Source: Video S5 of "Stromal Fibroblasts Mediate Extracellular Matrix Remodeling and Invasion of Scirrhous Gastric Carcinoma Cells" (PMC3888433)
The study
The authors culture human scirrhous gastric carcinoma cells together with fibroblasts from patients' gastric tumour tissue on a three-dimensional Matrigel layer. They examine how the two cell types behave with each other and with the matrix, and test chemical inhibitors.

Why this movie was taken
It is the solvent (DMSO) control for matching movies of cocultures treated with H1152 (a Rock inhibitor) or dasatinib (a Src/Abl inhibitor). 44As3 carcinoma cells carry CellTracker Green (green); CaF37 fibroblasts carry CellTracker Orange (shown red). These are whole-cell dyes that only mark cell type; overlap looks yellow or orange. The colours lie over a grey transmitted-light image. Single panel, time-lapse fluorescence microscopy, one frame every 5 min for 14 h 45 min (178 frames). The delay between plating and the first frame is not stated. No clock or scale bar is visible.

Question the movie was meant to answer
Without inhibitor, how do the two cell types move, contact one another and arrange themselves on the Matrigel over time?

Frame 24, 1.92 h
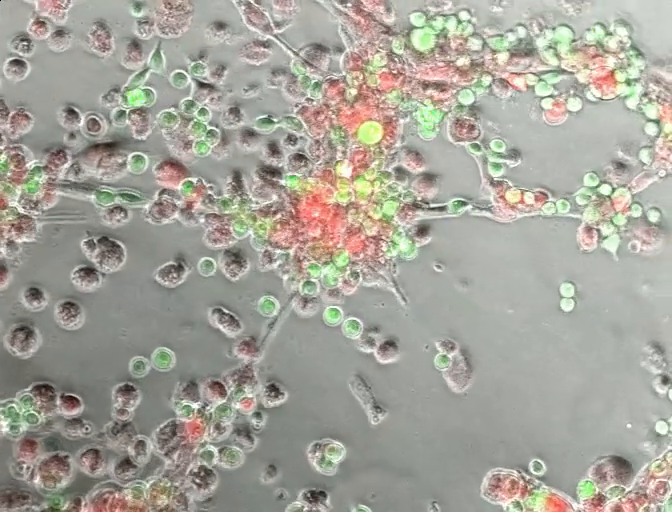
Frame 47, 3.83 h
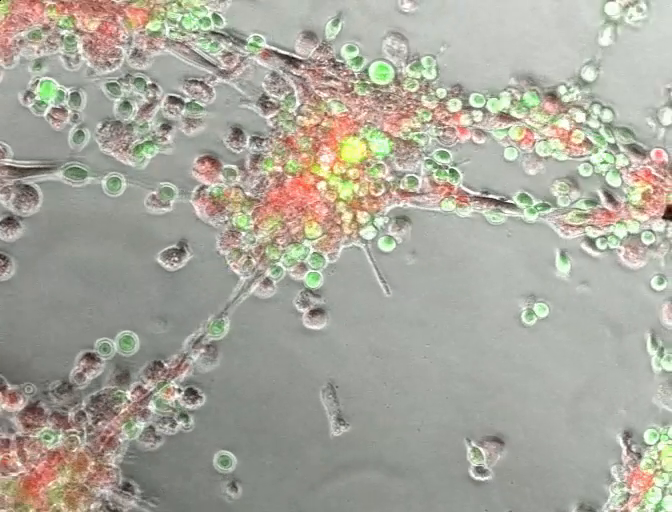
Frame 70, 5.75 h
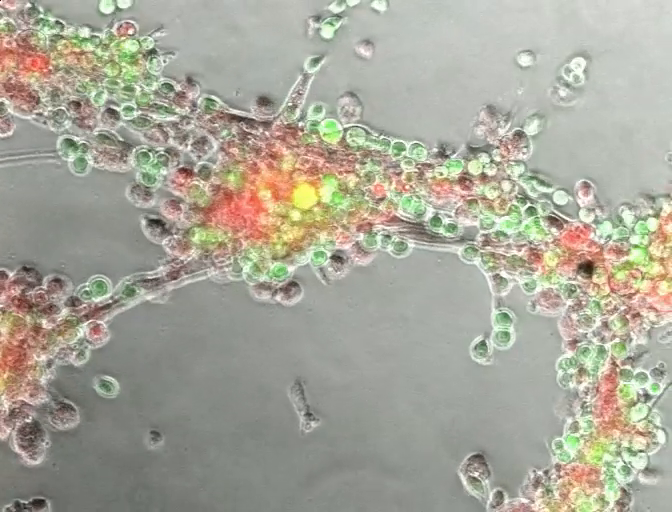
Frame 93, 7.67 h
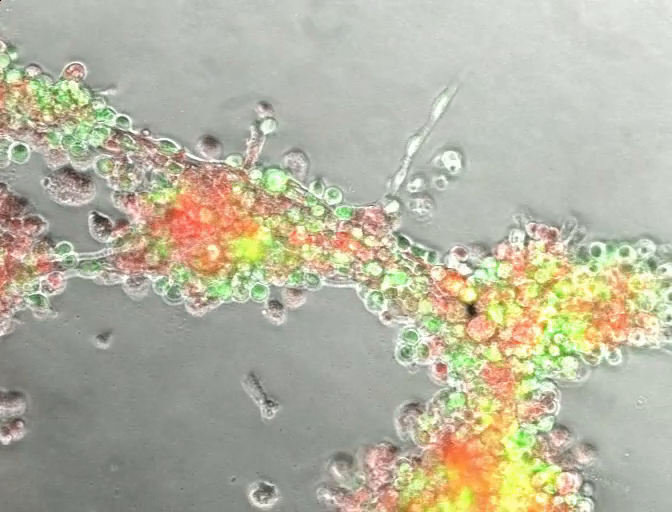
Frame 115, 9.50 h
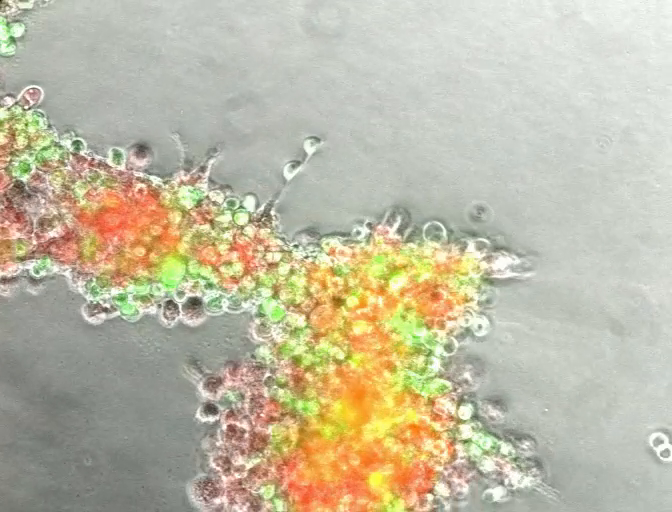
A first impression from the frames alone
Single carcinoma cells change shape and travel while stable pairs stay round and quiet. Seen: an unequal CellTracker Green pair near the lower-left aggregate stays round and touching from about 0.4 h until the cord takes it in at about 6 h. The distant doublet, whose identity is uncertain, keeps its shape from about 8.8 h to the end. Over overlapping hours a single carcinoma cell repeatedly elongates and moves, and near the right cord cells elongate while apart and round up when together. Inference: contact between two carcinoma cells may suppress protrusion, so lone cells search until they find a partner. Few examples, and local gel differences could explain it.

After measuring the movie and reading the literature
Lone and touching cancer cells stretch alike
One lone stomach-cancer cell repeatedly stretches and crawls while one nearby touching pair stays round, but in a second culture movie half of the lone cell tracks and half of the touching ones stretched, so contact between cancer cells does not explain the difference.

The reader saw a lone carcinoma cell stretch and travel while pairs stayed round, and proposed that contact between carcinoma cells suppresses protrusion. Cause cannot be tested here: nothing perturbs cell-cell adhesion and no viability dye is present. The predicted contrast can be tested, and mostly fails.

In S5 the examples are partly real. The lower-left pair stays round until the aggregate reaches it at about 5.4 h, and the lone cell stretches and rounds three times from about 4.4 h. Against nearby gel it moves about 117 px in 3.5 h, the pair 47 px in 3.7 h, although gel strain makes this soft. But only 1 of 2 scorable pairs stays round. The right-cord cells are pointed in contact at frames 16-20, round at 22-26, separate at 31, meet again at 40, round, and one is pointed in contact at 50-51. The lone cell itself sat round and nearly still for two hours, moving no more than the pair over frames 36-44. The distant doublet has near-background green and cannot be scored.

The decisive comparison is S1, where free cells are numerous. By tracks, 23 of 46 isolated and 52 of 111 touching tracks became elongated; the difference in elongated 30-min windows is 0.04 (95% CI -0.11 to 0.20). Isolated tracks moved slightly less than touching ones (7.9 against 9.9 px per 30 min). Gel motion was not subtracted there, masks miss thin protrusions, and a modest contact effect remains possible. In S2, without fibroblasts, four long-tracked lone cells moved 4-13 px in 7-9 h and three doublets 5-8 px, so lone cells do not search by default.

Results against this reading: the S5 lone cell did out-travel the pair; in S6 and S7 isolated cells were somewhat more often elongated (42% of 12 against 33% of 21; 28% of 39 against 16% of 128); and very elongated cells were commoner among singles in a first S1 scoring (5.7% against 3.0%).

I conclude that these cells alternate between round and elongated states regardless of homotypic contact. A role for fibroblast-driven gel tension is only a suggestion: isolated elongated cells in S1 did not point at aggregates. Rounding after collision fits known contact inhibition of locomotion but was seen once. The source paper pools migration by cell type, and none of the figures opened (1, 2, 4, 5, S1, S2, S4, S5) compares singles with pairs.

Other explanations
A. Contact suppresses protrusion in carcinoma pairs (first reader): about 7% as a general rule. For: lower-left pair (1 of 2 scorable), rounding at 22-26 and 40-46, S6/S7 lean. Against: S1 tracks, right-cord cells pointed in contact, quiet lone cells in S2.
B. Transient rounding after collision, then protrusion from the free pole and separation (homotypic contact inhibition of locomotion): about 15% as a contributor. For: one collision, frame 40, round to 46, pointed at 50-51; outer points at 16-20, separation at 31. Against: one group, one collision; rounding at 22-26 occurred well after contact. Collisions were not scored in S1.
C. Quiet pairs are dead, dividing or unattached: possible for the distant doublet and for bright quiet cells in S2; unlikely for the well-dyed lower-left cell. Untestable without a viability dye.
D. Travel is gel drift: not all of it for the lone cell, whose distance from adjacent debris grows from about 20 to about 76 px, frames 36-76, and which moves against gel patches; the strain share is unknown.
E. Attraction to a fibroblast: the right-cord upper cell points at a red cell at frames 9-20. Plausible, one case, not separated.

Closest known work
PMC3888433 (opened, source): same cells; round 44As3 alone, motile and in chains in coculture; no single-versus-pair comparison found. PMC2927909 (opened at passages) is the nearest general result: contact inhibition of locomotion includes protrusion collapse on contact, and malignant cells usually keep the homotypic form; it predicts repolarisation and separation, as in the one right-cord group, not lasting quiet pairs. Only abstracts seen: PMC2913244 (protrusion inhibited at contact, promoted at the free edge), PMC4552721 (cadherin switch decides staying or separating), PMC6342997 (cancer cells on fibroblast protrusions). Left as new: only a null comparison in one S1 field, which is not a discovery.

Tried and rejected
Edge-gradient segmentation merged the lone cell with debris; green masks used. Automatic tracking of the right-cord pair lost one cell; hand seeds used, with poor splits at 6-10 and 22-24 not relied on. A debris track from frame 31 stopped at the image edge and was restarted. Doublet and late-particle matching was weak (0.54-0.55), so no motility claim for it. Cell-frame counts in S1 are pseudo-replicated, so a per-track test was added; it gave the same shape null and reversed the expected motility difference. Durotaxis rejected as a claim: orientation near random for isolated cells. S2: one further round object (66 frames, area 327 px, AR 1.11) moved 24 px, and one 15-frame track moved 72 px, probably floating or mislinked; neither checked by eye.

